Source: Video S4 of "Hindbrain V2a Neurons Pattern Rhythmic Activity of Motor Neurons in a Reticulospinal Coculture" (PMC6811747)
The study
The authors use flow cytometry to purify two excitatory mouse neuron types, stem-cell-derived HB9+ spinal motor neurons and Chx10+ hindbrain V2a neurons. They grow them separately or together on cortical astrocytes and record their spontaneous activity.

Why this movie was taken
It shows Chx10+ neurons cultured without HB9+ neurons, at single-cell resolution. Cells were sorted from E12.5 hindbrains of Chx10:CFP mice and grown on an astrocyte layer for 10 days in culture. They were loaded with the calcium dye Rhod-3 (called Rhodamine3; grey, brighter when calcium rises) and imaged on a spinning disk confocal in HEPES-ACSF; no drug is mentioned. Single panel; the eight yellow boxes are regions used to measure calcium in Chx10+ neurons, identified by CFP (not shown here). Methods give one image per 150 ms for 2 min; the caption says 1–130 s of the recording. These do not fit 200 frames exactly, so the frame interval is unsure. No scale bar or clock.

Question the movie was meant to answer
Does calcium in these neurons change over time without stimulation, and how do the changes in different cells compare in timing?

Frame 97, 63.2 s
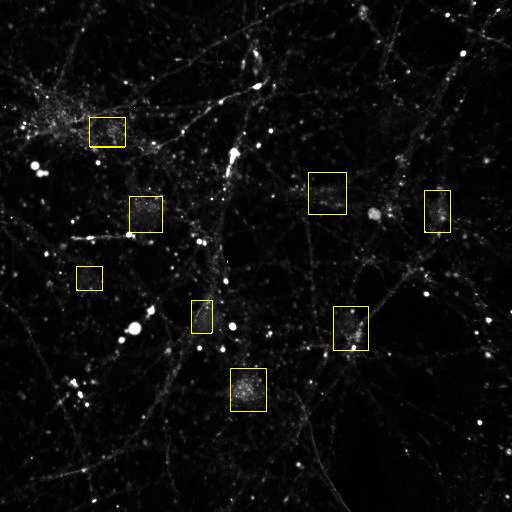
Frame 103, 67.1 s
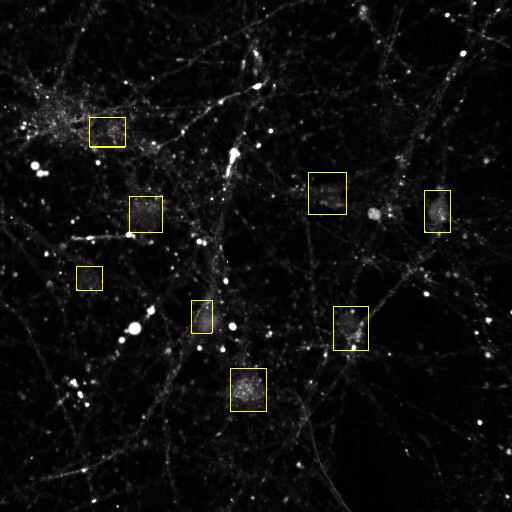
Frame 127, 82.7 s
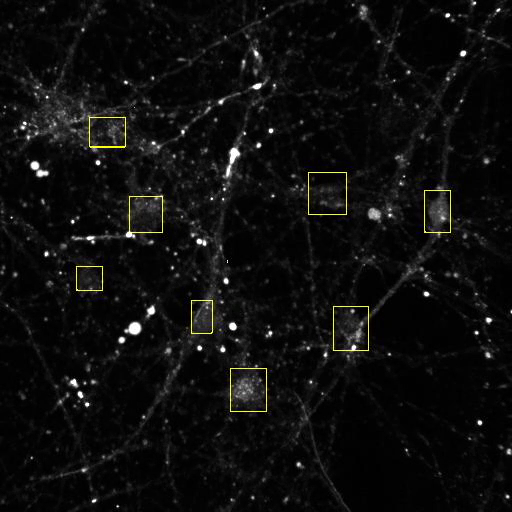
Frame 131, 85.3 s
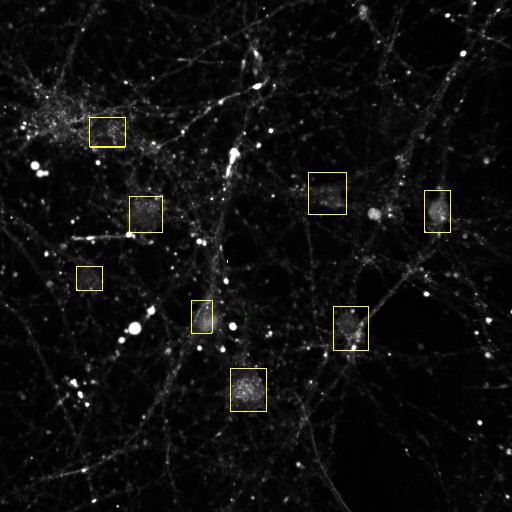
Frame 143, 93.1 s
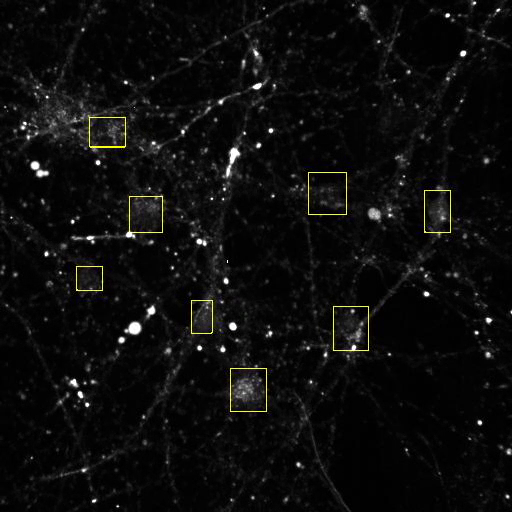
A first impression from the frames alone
An apparent failed ignition falls about when the next burst was due, splitting a 19 s pause into two ordinary gaps. Seen: at 73.0 s the outer cell rises alone to about a quarter of its burst size and fades within about 2 s. This comes about 9 s after the fifth burst (63.9 s) and about 10 s before the sixth (83.3 s). Five of the nine gaps between shared bursts are 9.0-11.1 s, so this pause divides into roughly 9.1 + 10.3 s. Inference: excitability in the outer cell or its hidden driver may recover on a roughly 10 s cycle while population recruitment can fail. The long gap would then be a skipped burst rather than a slower clock. Size alone does not obviously decide the outcome: at 93.1, 117.7 and 128.7 s the cell showed similar or weaker signals and bursts followed, although those frames may catch it mid-rise. Counter-evidence: there is no comparable outer-cell event about 10 s into the 43.1-63.9 s gap, and two gaps of about 15.5 s do not fit a strict multiple.

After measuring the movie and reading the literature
First-to-light neuron fires once without a burst
In one dish of purified hindbrain neurons, the monitored cell that showed the largest early rise in all ten shared bursts also lit up briefly once with almost no followers, which looks like a burst that failed to start, but this single event gives no good evidence for a 10-second clock.

First, what cannot be tested. There is one event in one cell in one movie, about 0.65 s per frame, with no voltage record, no perturbation and no second Chx10-only movie. Cause, mechanism and repetition are untested.

Seen. Ten shared bursts occur 8.7-21.1 s apart. At frame 112, between the fifth and sixth, one bipolar neuron near the right edge brightens with both processes to a quarter of its burst size and fades within about 2 s. It is the largest between-burst event in a blind search, and is not drift, compression or saturation. It is briefer than a burst. It is not strictly solo: the middle-left boxed cell rises by 8% of its burst, starting one frame earlier, and the lower-right box by 11%, perhaps from the outer cell's own process.

The same neuron has the largest fractional rise of eight boxed cells in the first frame of 10 of 10 bursts. A real lead is resolved in 5 of 10, when the rest of the field is still at baseline. In the other five the field is already rising; in one of these unboxed regions match it. At frame 112 the other seven boxed cells average 0.09 of the outer cell's fractional rise, inside the 0.07-0.22 range of the five resolved starts. The simplest reading is a burst start that failed to recruit (about 60%, inferred). Against it, the event map resembles lead frames only weakly outside the outer neuron, and isolated firing unrelated to burst initiation remains quite likely. The cell may follow a driver that is not visible.

The 10 s clock is poorly supported (about 10%). A random event would halve this pause as neatly 18% of the time. None of the other three long pauses contains an outer-cell event, and the middle-left cell's other small events come 13-18 s after a burst. Nor can I show that small events cluster late in pauses: P = 0.13.

The source paper plots the event as an unremarked bump in Figure 3K; its Figures 4-6 show no such event in a Chx10+ cell. The nearest paper opened, on preBotC burstlets (PMC6964920), already describes small events matching the pre-burst phase that fail to become bursts. Leader sites are also known in cultures (PMC6554329). Only the setting, a purified hindbrain Chx10+ culture, is left as new. Long full-rate recordings with silencing or stimulation of the early cell would decide it.

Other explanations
(a) Spontaneous firing of this cell unrelated to burst initiation: about 35%. For: one event; the middle-left cell also shows small events that do not recruit. Against: this is the earliest of the boxed cells in 10 of 10 bursts.
(b) 10 s clock with a skipped beat: about 10%, a stronger form of the best reading and overlapping with it. For: 9.3 + 9.7 s. Against: a random event in this gap would split it into two ordinary pieces (8.4-11.2 s) 18% of the time, and 21% of all eligible frames fall 8.4-11.2 s after a burst, under a rule chosen after seeing the event; 0 of the other 3 long gaps (21.1, 15.9, 15.2 s) contains an outer-cell event; 15-16 s gaps are not multiples; the middle-left cell's other four events come 13.0-18.1 s after a burst.
(c) Excitability rising through the pause, so that small events come late: cannot tell. Four of five middle-left events, counting the one at 112, fall within 4 s of the next burst, but this came out not significant (P = 0.13; 45% of eligible frames are that late). Compatible with the best reading.
(d) Glial event or imaging artefact: under 3%.
(e) Driver outside the field or unlabelled inside it: not excluded. Compatible with the best reading.
(f) The outer cell only looks early because its signal rises faster: may explain the five unresolved bursts, less easily the five where almost nothing else was lit.

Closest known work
Nearest opened: PMC6964920 (passages), preBotC burstlets. Same: small events resembling the pre-burst phase, in an inconstant subset of burst neurons (about 20%), failing to become bursts. Differs: breathing slice, Dbx1 neurons, raised potassium, many events. What is left as new is only the setting: one possible example in a purified hindbrain Chx10+ culture.
PMC6554329 (passage): cultured networks; threshold-governed bursts and early 'leader' sites, often at array edges, which may reflect initiation zones outside view. Same caution applies here.
PMC9023056 (passages): model of burstlets and bursts.
PMC5308898 (passages): purified V2a or V3 spinal circuitoids burst rhythmically; no leader or failed burst in passages read.
PMC7198714 (passages): spinal slice cultures; intrinsic activity at about 30% of electrodes when AMPA receptors are blocked; Hb9 interneurons follow bursts and do not initiate them.
PMC3704672 (abstract only): leader neurons consistently fire first in cortical culture bursts.

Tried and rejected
Compression refresh, drift, field flicker, saturation (rejected). Astrocyte origin (rejected on shape and decay). A second solo event of the outer cell (none found). Event placement as evidence of a clock (18% and 21% by chance). Late clustering of the middle-left cell's small events (P = 0.13; my first report gave this too much weight). Map match to lead frames outside the outer neuron (weak). Activity in the frame before each lead frame: no tile above z 2.4; the highest, before burst seven, is on the outer neuron itself. The chance overlap of the middle-left cell with the event, 8-16%, counts that overlap itself among its events, so it is slightly too high. Decay of the second burst discarded (baseline window fell on the next burst).

